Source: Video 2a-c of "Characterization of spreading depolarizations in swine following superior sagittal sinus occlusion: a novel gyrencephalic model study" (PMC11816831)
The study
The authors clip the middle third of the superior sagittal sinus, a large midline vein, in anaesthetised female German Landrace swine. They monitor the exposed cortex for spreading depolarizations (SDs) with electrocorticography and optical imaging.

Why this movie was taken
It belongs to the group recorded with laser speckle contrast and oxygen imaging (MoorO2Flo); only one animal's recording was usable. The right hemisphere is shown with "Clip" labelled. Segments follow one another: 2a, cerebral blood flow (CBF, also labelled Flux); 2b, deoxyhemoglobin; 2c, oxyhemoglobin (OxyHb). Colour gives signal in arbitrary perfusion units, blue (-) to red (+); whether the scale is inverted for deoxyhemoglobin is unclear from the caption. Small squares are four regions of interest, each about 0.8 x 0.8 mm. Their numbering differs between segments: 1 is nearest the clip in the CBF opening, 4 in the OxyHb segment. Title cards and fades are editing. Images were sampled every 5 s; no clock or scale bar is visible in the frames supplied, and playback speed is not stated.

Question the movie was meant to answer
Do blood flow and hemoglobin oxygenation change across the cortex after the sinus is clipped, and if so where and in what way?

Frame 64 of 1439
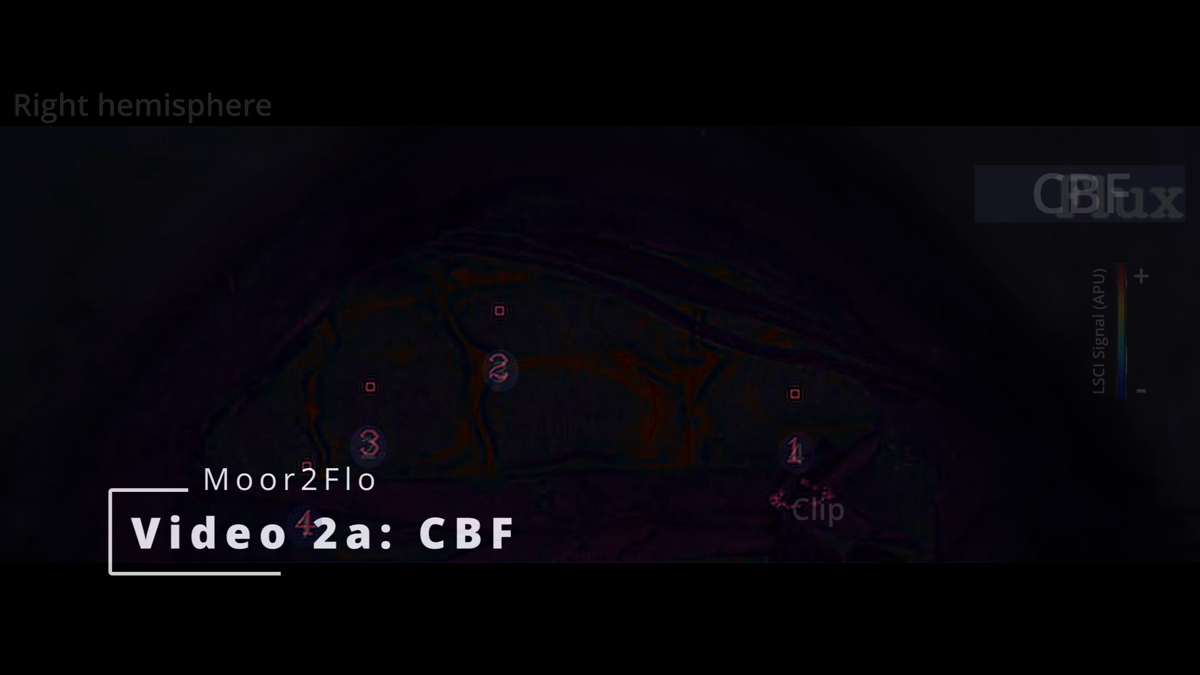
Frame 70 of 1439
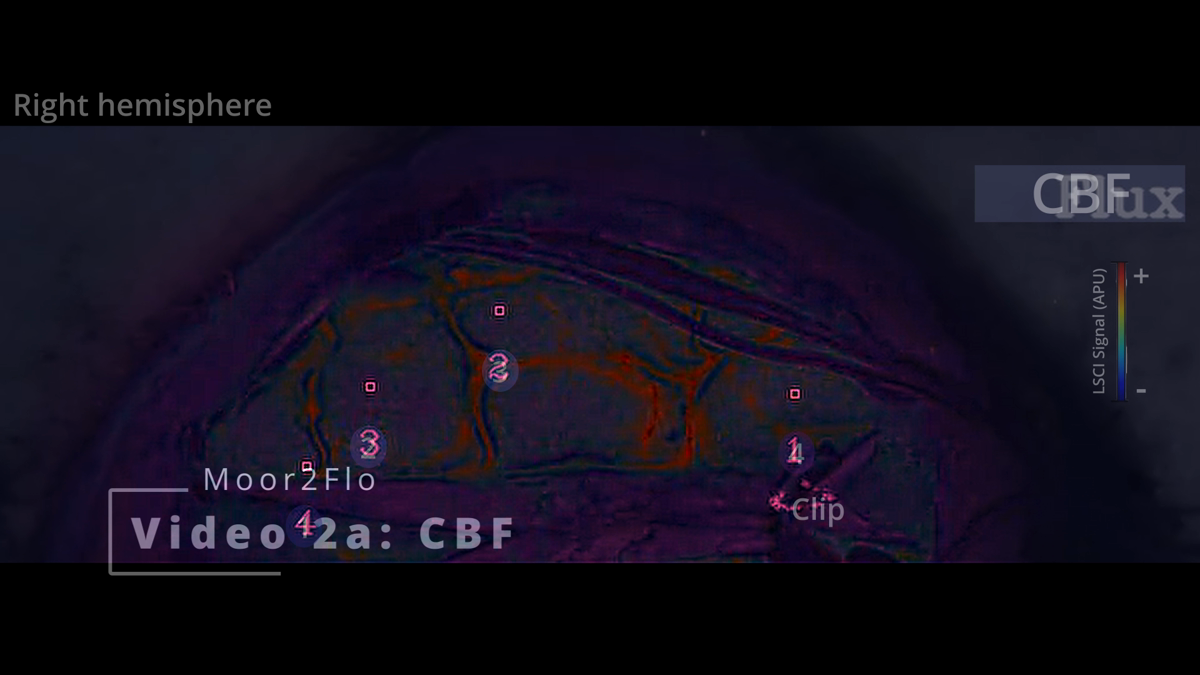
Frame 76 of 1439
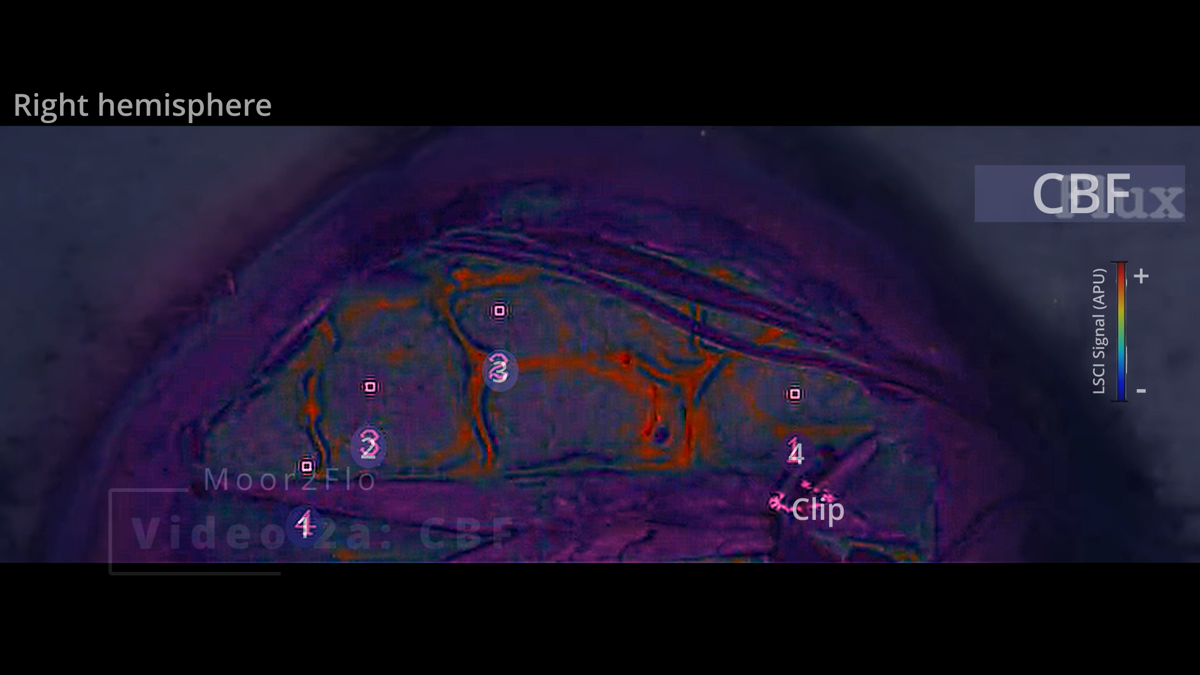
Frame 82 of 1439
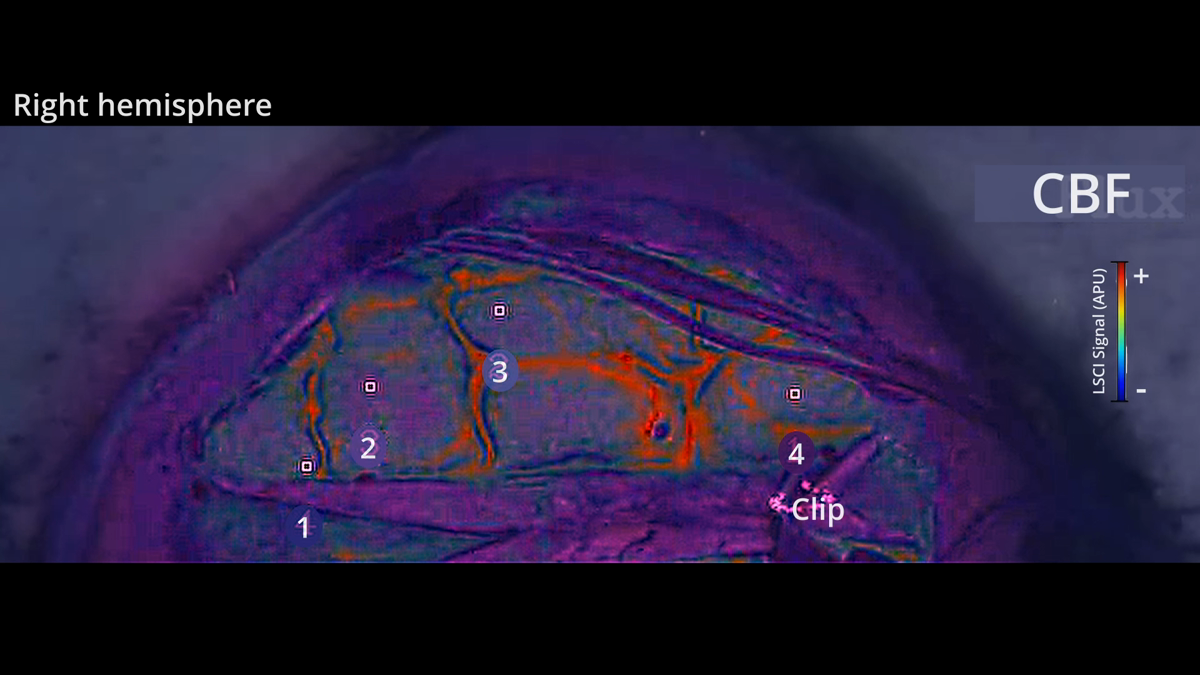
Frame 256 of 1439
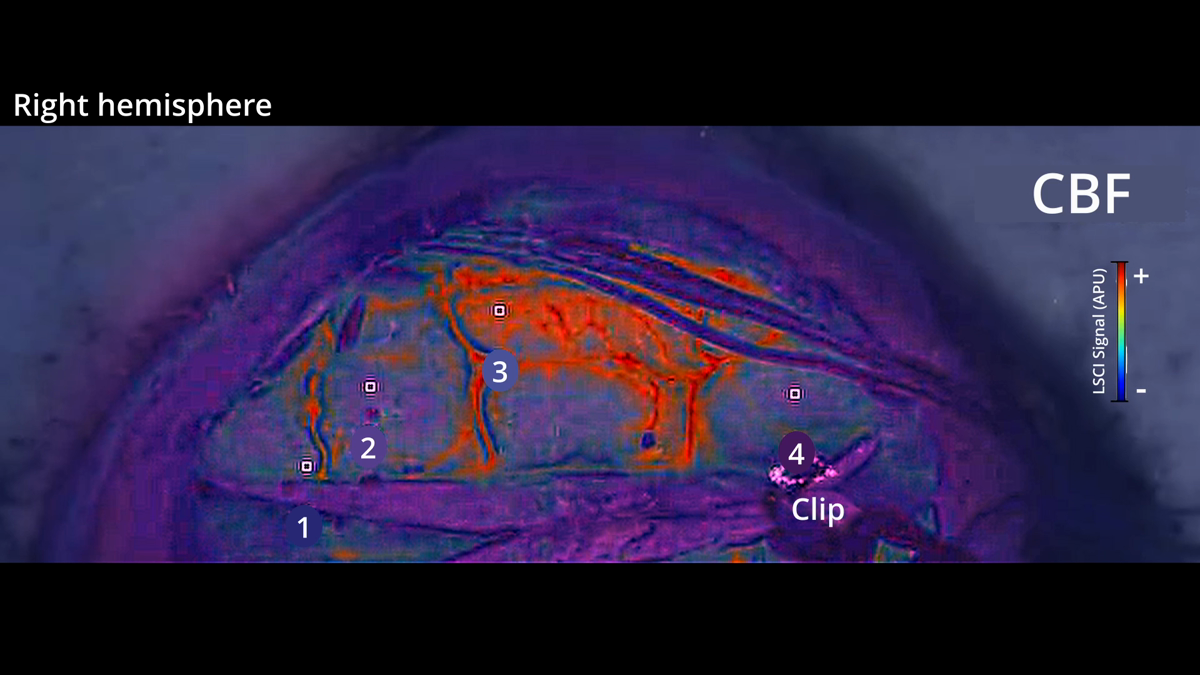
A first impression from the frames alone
The first two hyperaemic patches spread away from the same vessel-filled groove, in opposite directions. Seen: flow in region 4's territory rises first on the side facing the branching vessels (82-103), then fills outward to the far and lateral edge (142). Later, region 3's gyrus rises first beside the same vessel group (221) and fills the opposite way (256-260). The deoxyhemoglobin fall (417-456, then 535-574) and the oxyhemoglobin rise (958-1006, then 1084-1123) repeat this. Inference: a single wave that started at the clip edge would be expected to cross region 4 from the clip toward region 3. The pattern instead fits a source hidden in the cortex under the branching vessels, which surfaces early on the region 4 bank and late on the region 3 bank. Congested veins in that groove, rather than contact with the clip, would then be the place to look for ignition. The notes treat the path as a simple series from region 4 to region 1.

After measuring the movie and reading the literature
First blood-flow patches spread in diverging directions
After a pig's midline brain vein was clipped, raised flow spread from the midline edge of the nearest brain fold and appeared much later on the next fold, heading another way; this does not establish a source hidden in the groove between them, and the start and the route between the folds were not seen.

What cannot be tested comes first. No electrode or depth image crosses the groove, the raw data are not available, and the start of the wave is hidden by a title fade, a flash and a clip movement. Whether the wave began under the vessel-filled groove therefore stays open, although the evidence leans against it.

After the sinus is clipped, a slow wave of raised flow passes from fold to fold. In region 4's fold it moves from the sinus- and clip-facing edge outward, with a part directed away from the vessels: 57 degrees in flow onset and 53-65 degrees in recovery, where 0 is straight away from the vessels. Oxyhemoglobin agrees loosely (81 and 32 degrees) and deoxyhemoglobin fits are too weak to use. In region 3's fold the wave moves away from region 4, at 131-142 degrees in flow and oxyhemoglobin onset, though recovery fits are poor and the deoxyhemoglobin fit conflicts. The two directions diverge, but are not opposite.

The corner beside the vessels and clip rises at frame 85, just before the clip visibly moves at 88. That is one kept frame, and 19% of fitted pixels were already above half-rise by then, including much of the clip-facing edge. Clip handling therefore remains a serious rival.

Region 3 follows about 120 frames after region 4's corner. At the flow-onset speed this is a long hidden path, which makes one source on two banks of a groove less likely. The argument is limited: other fits give different speeds, and the paper's plotted clock does not match the movie's spacing. Strips lateral to the vessels rise slightly before region 3 at half-rise, but at a lower threshold the first pixels lie at the vessel junction, which suits the first reader.

In the paper's other movie, one of two clip-side folds clearly starts at its medial-anterior corner; the other is unclear. Together, 2 of 3 clip-side folds in two animals show a medial start.

The paper reports one wave starting at the clip, and Fig 4b pictures both patches. Fig 3b begins too late to test the start. That folds shape such waves is known, so what remains is a measured example: diverging directions and a visible gap in one wave. Raw onset maps and electrodes on the medial edge and across the groove would decide between entry beside the sinus, clip contact and the groove.

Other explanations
(1) Source under the vessel group, both banks (first reader): about 15%. For: both territories start at ends near the vessels; junction pixels lead region 3 at the 30% threshold. Against: region 4's vector has a strong medial-to-lateral part and its whole clip-facing edge is early; the 120-frame lag at the CBF onset speed of about 5.5 px/frame would be about 650 px, long for one sulcal bank. That argument is weak: other fits give 2.8-8.6 px/frame, playback is unverified, and hidden speed is unknown.
(2) Clip contact or traction starts the region 4 wave: about 25%. For: clip moves at 88-97 with its tip at region 4's lower edge; the whole clip-facing edge is early; OxyHb shows the same move just before its patch. Against: corner index rises at 85 before visible clip change at 88, but by one kept frame, at the end of the fade. Earlier handling is unseen. Compatible with the best reading's direction.
(3) Two separate SDs: about 10%. For: the silent gap. Against: regions 3, 2, 1 follow in order; authors count one.
(4) Artefact alone: under 3%; flash explains 91-94 but not the later progression or recovery.

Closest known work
PMC11816831 (source, opened) is nearest: same wave and route, pictured in Fig 4b; it puts the origin at the clip. PMC6572820 (opened, passages): SD imaged through pig cortical grey matter, 3-9 mm/min, irregular patterns noted for gyrencephalic brain; KCl-triggered, no vein clip. PMC5602748 (opened, passages): SD trajectories on folded human cortex; cites swine IOS videos showing branching, and SDs confined to one gyrus. PMC4735361 (opened, passages): model in which fissures, sulci and bends shape or block the wave. PMC5997957 (opened, passages): single ascending cortical vein thrombosis triggered SD in 2 of 9 mice. PMC7393358 (abstract only): heterogeneous propagation. Left as new: only the measured within-gyrus vectors and visible gap for this one venous-clip wave.

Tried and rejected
Flash frames 91-94 excluded from onset fits. First ROI coordinates were misplaced, corrected; OxyHb ROI 3 coordinate gave no signal and was not used. DeOxyHb fits run on revision: too weak and censored to use, with a conflicting region 3 direction. My earlier statements that the start is a single corner, that front speeds are similar in general, and that lateral strips clearly lead were too strong: other edge pixels are early, speed similarity holds for CBF onset only, and strip lead depends on threshold. A visible surface route linking about 130 to 190 was looked for and not found. No physical speed claimed: no clock or scale bar.

